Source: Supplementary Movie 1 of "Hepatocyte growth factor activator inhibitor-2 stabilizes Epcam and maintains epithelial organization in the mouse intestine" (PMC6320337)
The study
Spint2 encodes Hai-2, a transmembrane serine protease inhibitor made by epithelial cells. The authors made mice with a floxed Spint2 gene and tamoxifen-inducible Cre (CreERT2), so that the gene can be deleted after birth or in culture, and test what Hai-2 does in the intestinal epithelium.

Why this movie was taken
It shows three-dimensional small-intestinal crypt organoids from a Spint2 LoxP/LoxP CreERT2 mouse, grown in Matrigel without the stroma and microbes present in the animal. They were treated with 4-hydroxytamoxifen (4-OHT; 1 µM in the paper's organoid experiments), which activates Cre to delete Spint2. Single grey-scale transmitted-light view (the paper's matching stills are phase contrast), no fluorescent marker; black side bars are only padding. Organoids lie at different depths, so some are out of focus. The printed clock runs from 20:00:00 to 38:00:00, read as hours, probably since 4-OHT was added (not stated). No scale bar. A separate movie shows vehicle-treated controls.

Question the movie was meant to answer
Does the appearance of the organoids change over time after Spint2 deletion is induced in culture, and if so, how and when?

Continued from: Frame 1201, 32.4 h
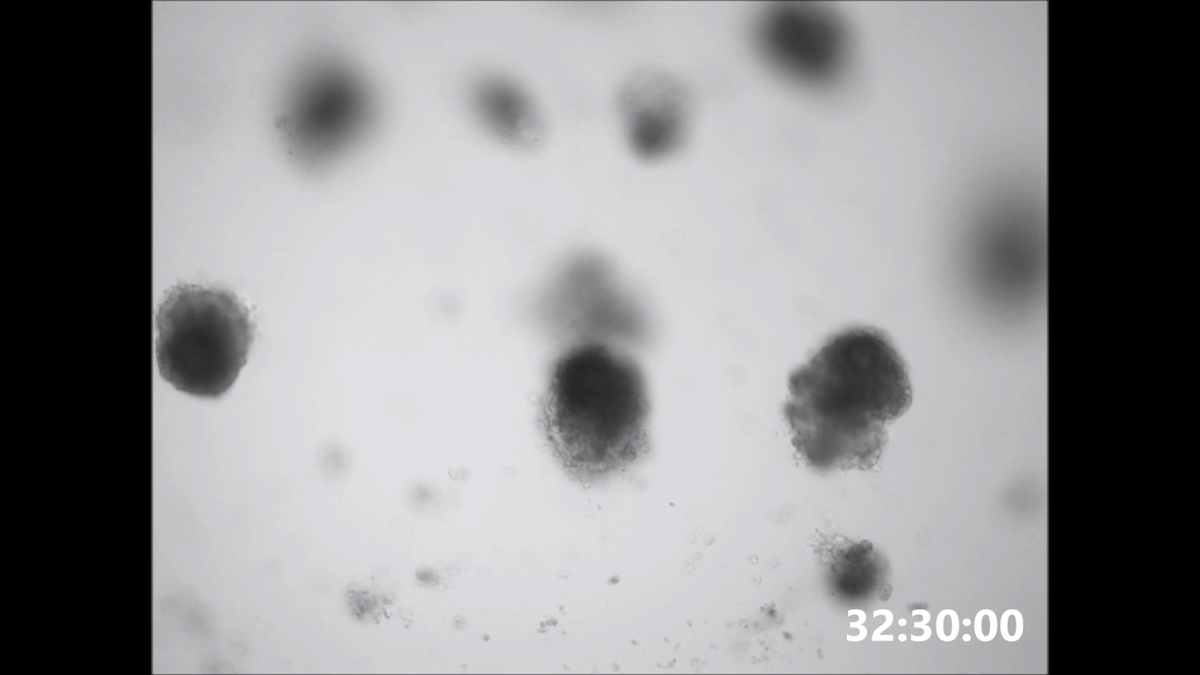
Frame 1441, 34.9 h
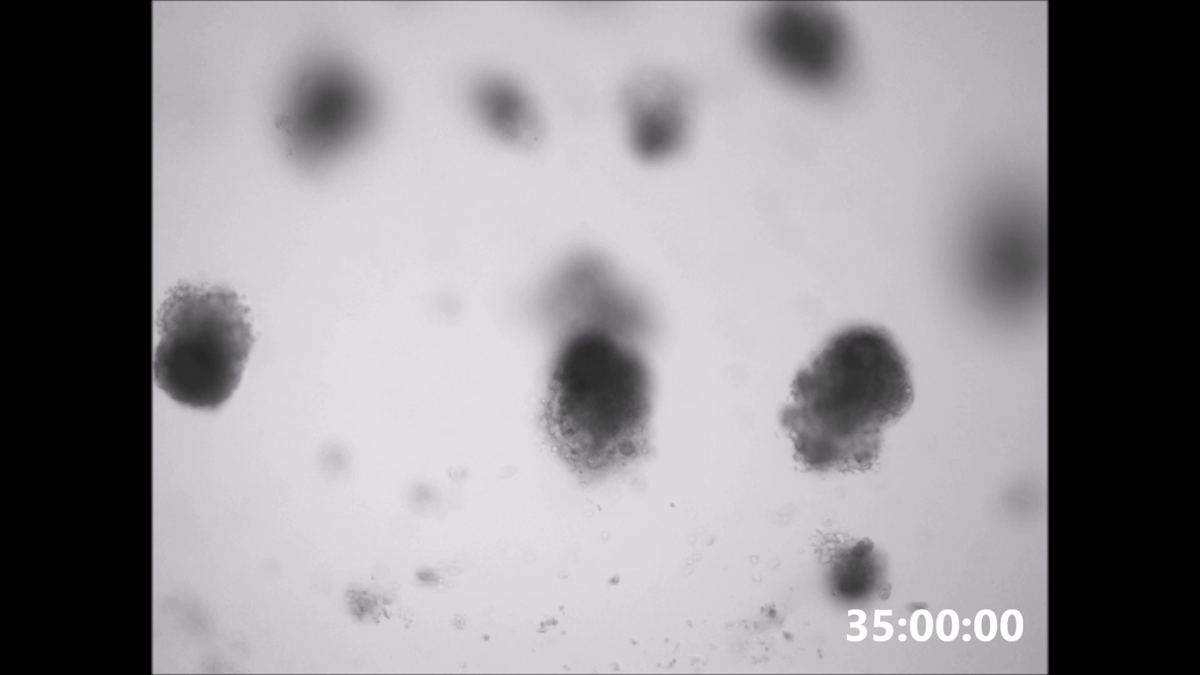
The far-left and central organoids keep coming apart into a compact mass and a trailing layer of loosened cells. In the far-left one, the dense part advances slowly and steadily away from its cap, where more separate, rounded cells become visible. The central core likewise pushes further past the former wall, leaving a broader granular skirt, but it is slowing down. The two masses move in opposite directions while the loosened cells stay roughly in place, so drift of the gel cannot explain it.

Contraction alone should draw a mass inward, yet both leading edges advance into the Matrigel. This favours packed contents, or a still-cohesive piece of epithelium, being squeezed out where the wall is weak. No cells are seen leaving those edges, but the central one is out of focus, so an open rupture is neither shown nor excluded.

The right-hand organoid keeps its dark lobe and ragged lower part with only slight further fraying, and the collapsed cyst shows no repair. Failure is now slow disintegration, with cell death probably contributing.

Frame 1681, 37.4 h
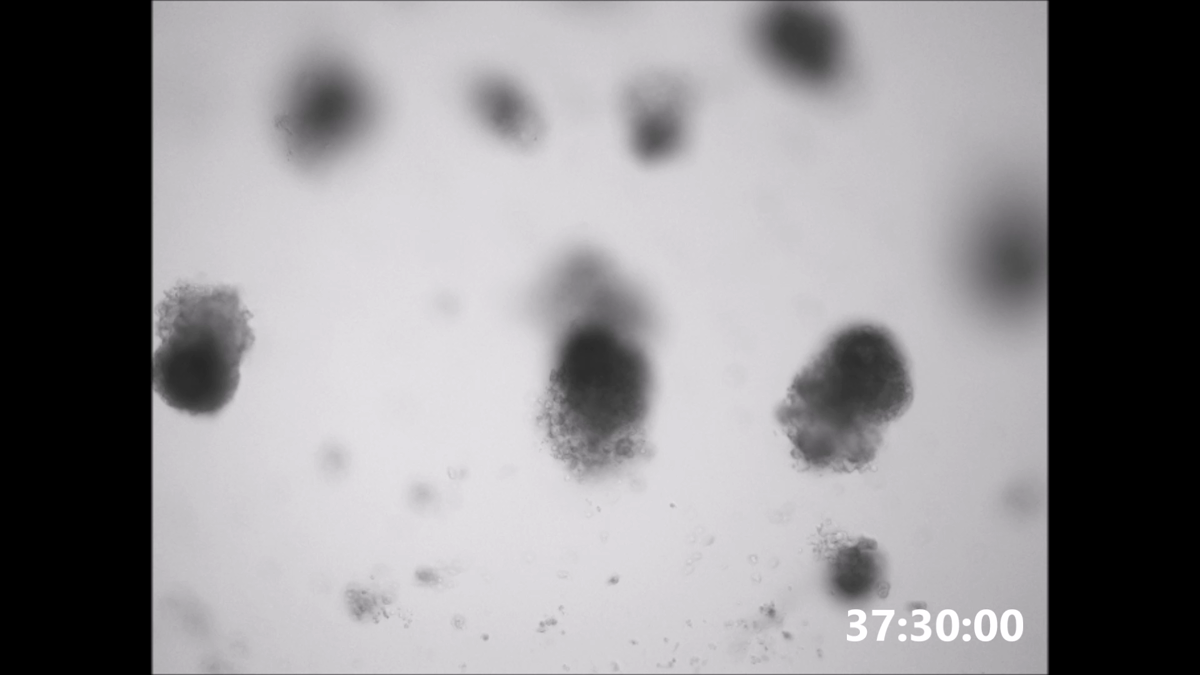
The far-left and central organoids finish sorting into two parts that differ in cohesion. In the far-left one, a notch deepens slowly between the dense mass, which rounds up as it edges further out, and the cap, which turns paler and more ragged as its cells lose contact. The central mass advances only slightly, but its skirt breaks into looser, separate granules. Rounding suggests that something still binds the dense part, either adherent epithelium or dead cells held together by mucus; transmitted light cannot tell which. The loosened cells have probably lost adhesion and many may be dying, yet most stay put, likely trapped by Matrigel.

The right-hand organoid's lower part thins and frays a little more, while the collapsed cyst's clump becomes rounder beside its remnants. No organoid in focus rebuilds a wall or a bud. The course fits progressive loss of cohesion after 4-OHT, first visible in the small cysts between about 23:00 and 23:45 and out of step between organoids. Vehicle-treated organoids in focus at the same clock times still have largely continuous walls, so culture decline alone is an unlikely cause.

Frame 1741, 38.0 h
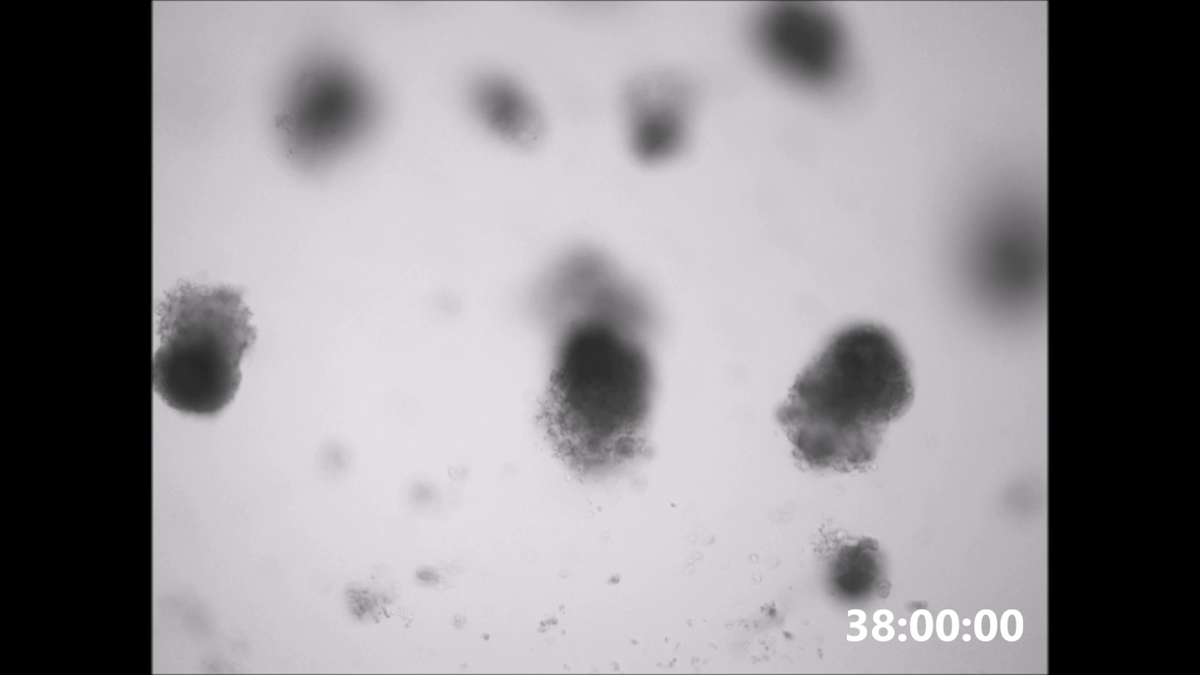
The organoids barely change over this last half hour, so the disintegration has slowed almost to a standstill. The far-left and central organoids keep their dense masses and their loosened cells in place, the right-hand organoid keeps its dark lobe and frayed lower part, and the collapsed cyst's clump stays beside its remnants. The cells neither disperse nor draw back together. Either most are dead or dying and held by Matrigel, or any remaining change is too slow to show in 30 minutes; transmitted light cannot tell which.

No epithelium in focus recovers a closed wall, so the loss of form is not reversed by 38 h, though later regrowth from surviving stem cells cannot be excluded. With no stroma or microbes present, neither is needed for this breakdown. That fits an epithelial need for Hai-2, and vehicle-treated organoids largely keep their walls. But this movie shows neither Hai-2, matriptase nor EpCAM, and acute activation of CreERT2 by 1 µM 4-OHT can itself cause apoptosis in intestinal organoids (PMC9332190), so 4-OHT-treated CreERT2 organoids without floxed Spint2 are also needed.

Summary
A small-intestinal organoid is a closed epithelium whose cell-cell junctions seal a lumen that collects fluid, mucus and shed cells. Hai-2 restrains membrane serine proteases. In other work, blocking matriptase protects Hai-2-deficient organoids, but cleavage-resistant EpCAM does not rescue Hai-2-deficient mice, so EpCAM cleavage alone is not enough to explain intestinal failure (PMC10482385). At 20 h most walls were continuous, although a few buds were already ragged. By 22.75 h the two large organoids in mid-field had swollen by about 25% and 11% in area, so their walls probably still held fluid. The upper cyst lost its round form from about 23:00. The lower cyst swelled and then gave way between 23:30 and 23:45, leaving a dense clump outside its old outline. The large organoids lost their luminal space, absorbed or lost buds, and darkened. From 26 h in the right-hand organoid, and more clearly from about 29 h in the central and far-left ones, the dense core moved off-centre while cells behind it or along the flank loosened. By 32.5 h these epithelia had parted into a dense mass and loosened cells. Change had nearly stopped by 38 h, with no wall visibly rebuilt. Progressive loss of cohesion, with cell death and perhaps contraction contributing, explains this sequence best.

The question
Yes, the organoids change strongly after 4-OHT. Epithelia are mostly intact at 20.0 h and inflated at 22.75 h. The small cysts fail between about 23.0 and 23.75 h; the large organoids fray and separate between about 29 and 32.5 h, and no organoid in focus keeps a normal wall at 38.0 h. Onset differs by several hours. The vehicle movie (22 to 44 h) helps to sort these changes. Its organoids also enlarge slowly, darken at the core and absorb buds, so those changes are not specific. Its organoids in focus largely keep continuous walls and do not split into a dense mass and loosened cells. In a second 4-OHT movie, organoids also become rough-edged and dense material becomes eccentric in at least one, more slowly and less completely. Wall loss thus goes with 4-OHT treatment, but Spint2 deletion is not yet proven as the cause: acute CreERT2 activation by 1 µM 4-OHT can itself cause apoptosis in such organoids (PMC9332190). 4-OHT-treated CreERT2 organoids without floxed Spint2 are needed. Nothing before 20 h is shown, so damage may have begun earlier.

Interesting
First, both the lower cyst and the large organoids swelled before they failed or deflated. Altered ion transport might load the wall before its junctions give way, or this may be an ordinary swelling cycle, since vehicle organoids enlarge too. The swelling is clear, its link to Hai-2 weak. Blocking CFTR, or following a luminal dye alongside controls, would test whether pressure hastens collapse.

Second, dense material became displaced in almost every organoid that failed: abruptly in the lower cyst, slowly in the right-hand, central and far-left ones, with the last two moving in opposite directions. This could be extrusion of packed contents through a weak wall, or contraction and sorting of a still-cohesive epithelium. Organoids without EpCAM show raised myosin light-chain phosphorylation, and ROCK inhibitors improve their integrity (PMC7912093), so contractility deserves a test. I am confident of the separation, not its mechanism. Live membrane, actin and death markers, with and without a myosin inhibitor, would distinguish these.

Third, organoids failed out of step, with the small cysts collapsing before the large bodies. Deletion efficiency, remaining Hai-2, cell composition or wall tension might set the timing. The asynchrony is clear, but a size effect is uncertain with so few organoids. A Cre reporter and single-organoid Hai-2 staining, compared with collapse time across many organoids, would test this.

